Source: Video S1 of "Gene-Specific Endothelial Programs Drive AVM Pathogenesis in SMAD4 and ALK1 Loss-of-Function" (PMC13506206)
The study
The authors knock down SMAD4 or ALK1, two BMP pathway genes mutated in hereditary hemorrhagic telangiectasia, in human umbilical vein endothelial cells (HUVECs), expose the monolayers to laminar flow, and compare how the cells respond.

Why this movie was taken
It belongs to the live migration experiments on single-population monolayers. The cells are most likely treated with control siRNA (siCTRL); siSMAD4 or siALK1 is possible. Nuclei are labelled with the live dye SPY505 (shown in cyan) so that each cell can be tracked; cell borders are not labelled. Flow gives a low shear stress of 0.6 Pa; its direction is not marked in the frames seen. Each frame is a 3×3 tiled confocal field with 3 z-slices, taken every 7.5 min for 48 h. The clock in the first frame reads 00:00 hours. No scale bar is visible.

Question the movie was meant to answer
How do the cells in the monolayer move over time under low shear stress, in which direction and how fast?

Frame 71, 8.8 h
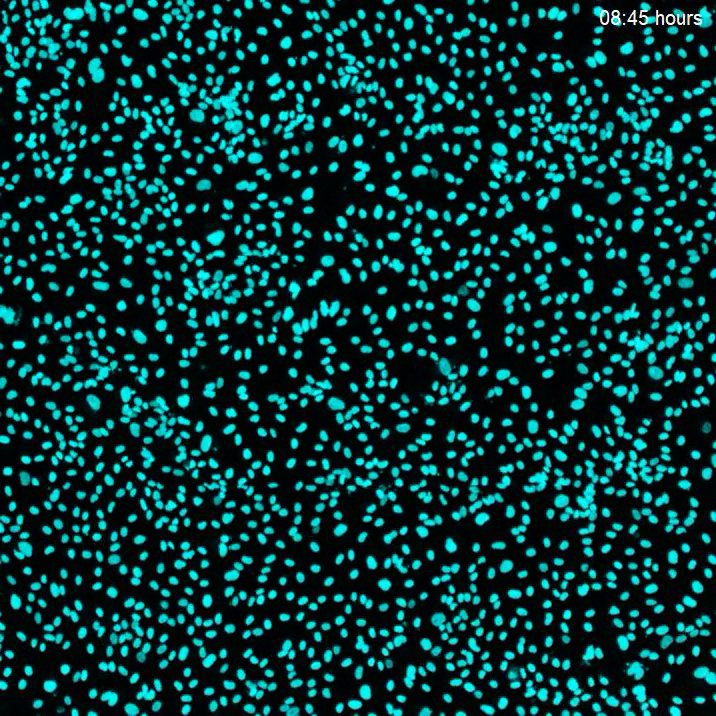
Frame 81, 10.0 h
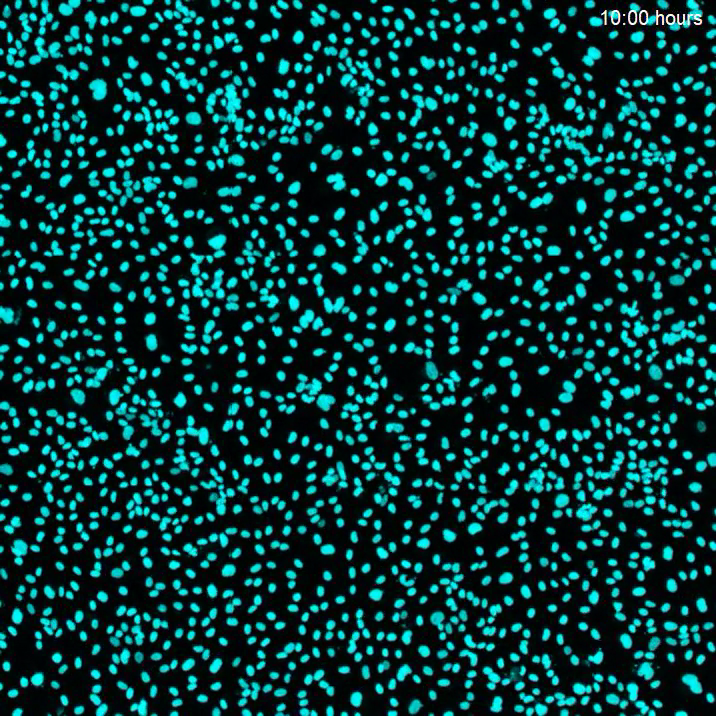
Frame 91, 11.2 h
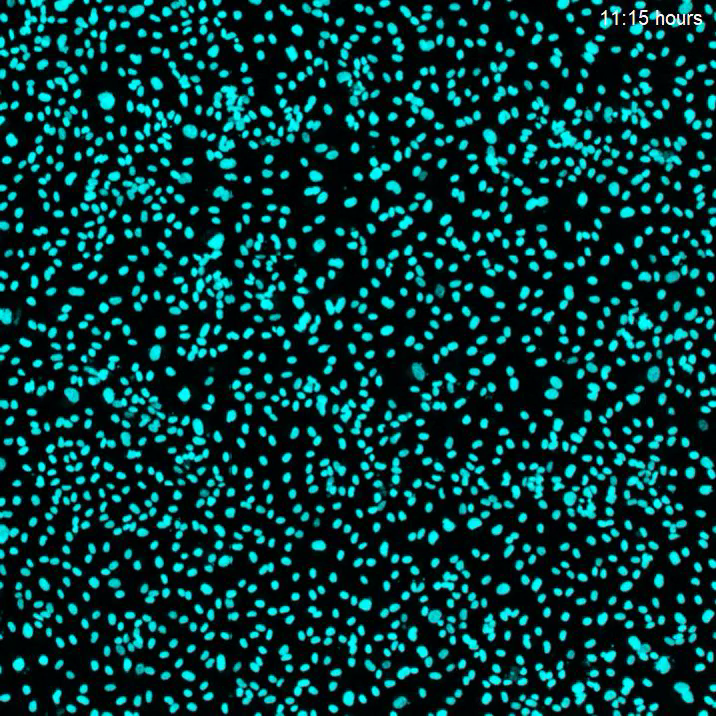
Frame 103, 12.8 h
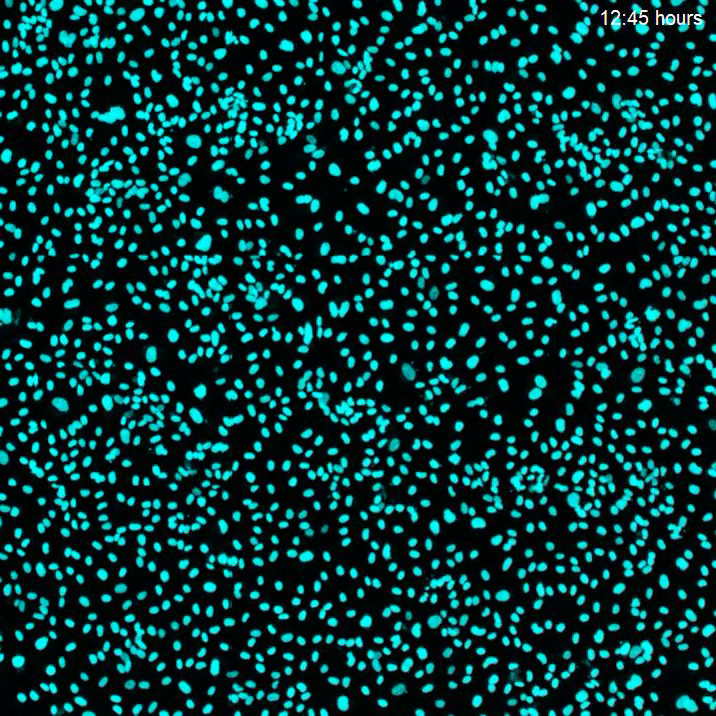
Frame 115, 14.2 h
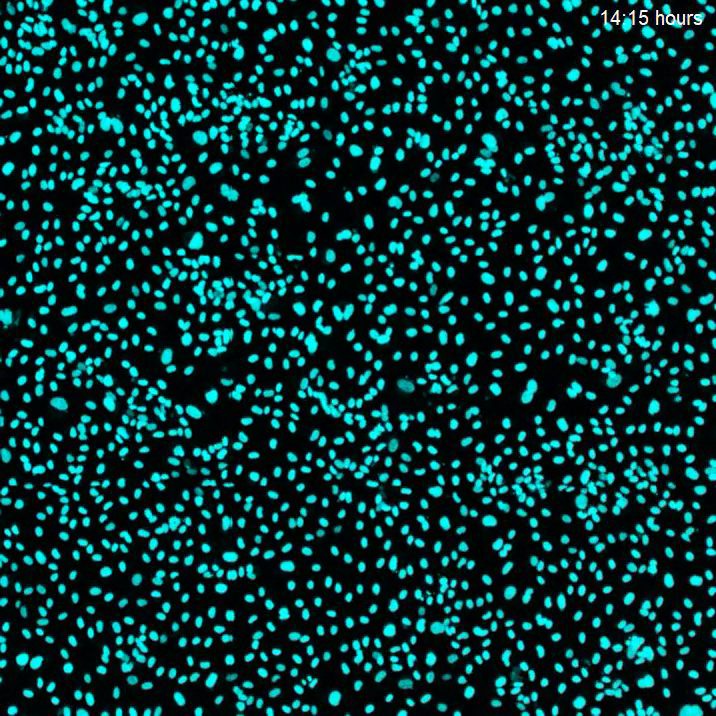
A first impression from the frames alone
The collective heading reverses from left to right at about 11 h. The tracked population leans left at 59-69% until about 10 h, is balanced near 11 h, then leans right, reaching about 85% at 16-20 h. Steady flow alone would predict one direction. A two-phase response (an early passive or relaxation phase, then active polarisation), a change in flow, or release of uneven packing would all fit. Stationary specks argue against stage drift as the cause.

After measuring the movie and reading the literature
Control cells move upstream, then turn downstream
Under weak flow, blood-vessel cells in one movie drift one way until about 11 hours and then most drift the other way before slowing, a reversal that the source paper already reports for cells given control siRNA.

What could not be tested comes first. No static control, reversed-flow control or pump log is available, and Figure 4 could not be viewed, so the cause of the turn is not shown here. 

The reversal itself is real in this movie. I detected about 1,700 nuclei per frame and linked them with 98% success. The cells are balanced for four hours. From 4 to 10 h, 62-68% move left; at 10-12 h they are balanced; at 16-18 h, 87% of 1,461 move right. Bias and speed then fade. The median velocity crosses zero at about 10.6 h. The first reader's numbers hold, except that the left lean starts at about 4 h.

About 64% of 688 cells tracked through both phases go from left to right; the tracks were not checked by eye. Patch correlation, which uses no tracking, agrees. One fixed speck holds its horizontal place until about 15 h while nuclei pass it. That argues against stage drift through the turn, but it is a single speck and does not cover the late phase.

The full switch appears in none of the five other movies. The second nuclear movie stays left for 48 h; the third goes from balanced to weakly right. This matches the paper's order of control, SMAD4 and ALK1 knockdown, so left is probably upstream. That is inference, because no arrow is drawn. Two measurements count against a simple reading. Both other nuclear movies also shift rightward over the same hours, by about 1.1-2.4 px/h against about 5 here, so part of the change may be shared. The probable control-with-control mosaic shows no left-to-right switch, so the response may not extend to that preparation.

The source paper already reports the finding. Control cells 'initially migrated against flow, then transiently reversed direction, and ultimately slowed', a biphasic adaptive response said to be plotted in Figure 4E for six experiments. Control Golgi polarity was weakly upstream at 4 h and reversed by 16 h, which covers most of the check the first reader proposed. The 2025 preprint says the same.

Of the first reader's causes, a two-phase response is right in outline, but 'passive, then active' is not supported, since upstream polarity is reported at 4 h. A pump change is less likely but untestable. Released packing may add to the patchy early phase; the later phase is alike in nine of nine blocks. The trigger is unknown. My only addition is turning by individual cells, from one movie.

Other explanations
1. Stage or image drift as the main cause (about 3%). Against: one bright speck at (273,329) stays within 272.5-274.5 px in x from frame 10 to about 122 (15 h), though its y varies by 3 px and it touches a nucleus from about frame 90; cells move both ways at once in the early phase. Limits: n=1 speck; after frame 122 the follower moved left and is unreliable; the jitter comparison between movies (r 0.03-0.22) does not decide. Drift in the late phase is therefore poorly tested, and a shared rightward component is not excluded.
2. A pump or flow change near 11 h (about 8%). Untestable without the log. Against: reported in a six-experiment mean and in separate fixed samples. For: s011 and s012 also shift rightward over the same hours, though less.
3. Passive relaxation of packing (about 6%). Against: the later phase is alike in 9 of 9 blocks with little perpendicular motion. For: the early phase is patchy, -0.5 to -3.2 px/h between blocks at 6-8 h.
4. Time, dye or handling effect independent of flow (about 7%). No static movie. For: the shared rightward shift and the absence of a switch in s013, which carries a different dye.
5. Tracking artefact (about 1%). Against: paired tracks and patch correlation agree.

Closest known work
PMC13506206 (opened): the same experiment; reports the reversal, says it is plotted, and reports a matching polarity reversal. Nothing of substance is left as new; I add per-cell turning in one movie.
PMC11741317, 2025 preprint of the same work (opened): 'control ECs initially migrate against flow, then reverse direction to move with flow, and ultimately slow down to cease migrating after 48h'; n=4. Same finding.
PMC4798962 (opened, passages only): Wnt5a/Wnt11 loss makes endothelial cells polarise and migrate against flow at lower shear; no reversal in the passages read.
PMC7960671 (opened, passages only): polarity against flow by flow and VEGF-A dose; no timed reversal in the passages read.
PMC3798183 (abstract only): upstream Golgi polarity at a rate set by shear stress.

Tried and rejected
The first tracking attempt gave no output; it was replaced by histogram-seeded linking. Cross-movie jitter did not decide on drift. The automatic search for static debris mostly returned slow nuclei, and following a second speck crashed, so the drift test rests on one speck and on kymographs read by eye. No duplicated frames; larger frame differences at frames 33-34 only. A late-phase drift test was not added: two calls remained and were kept for filing.

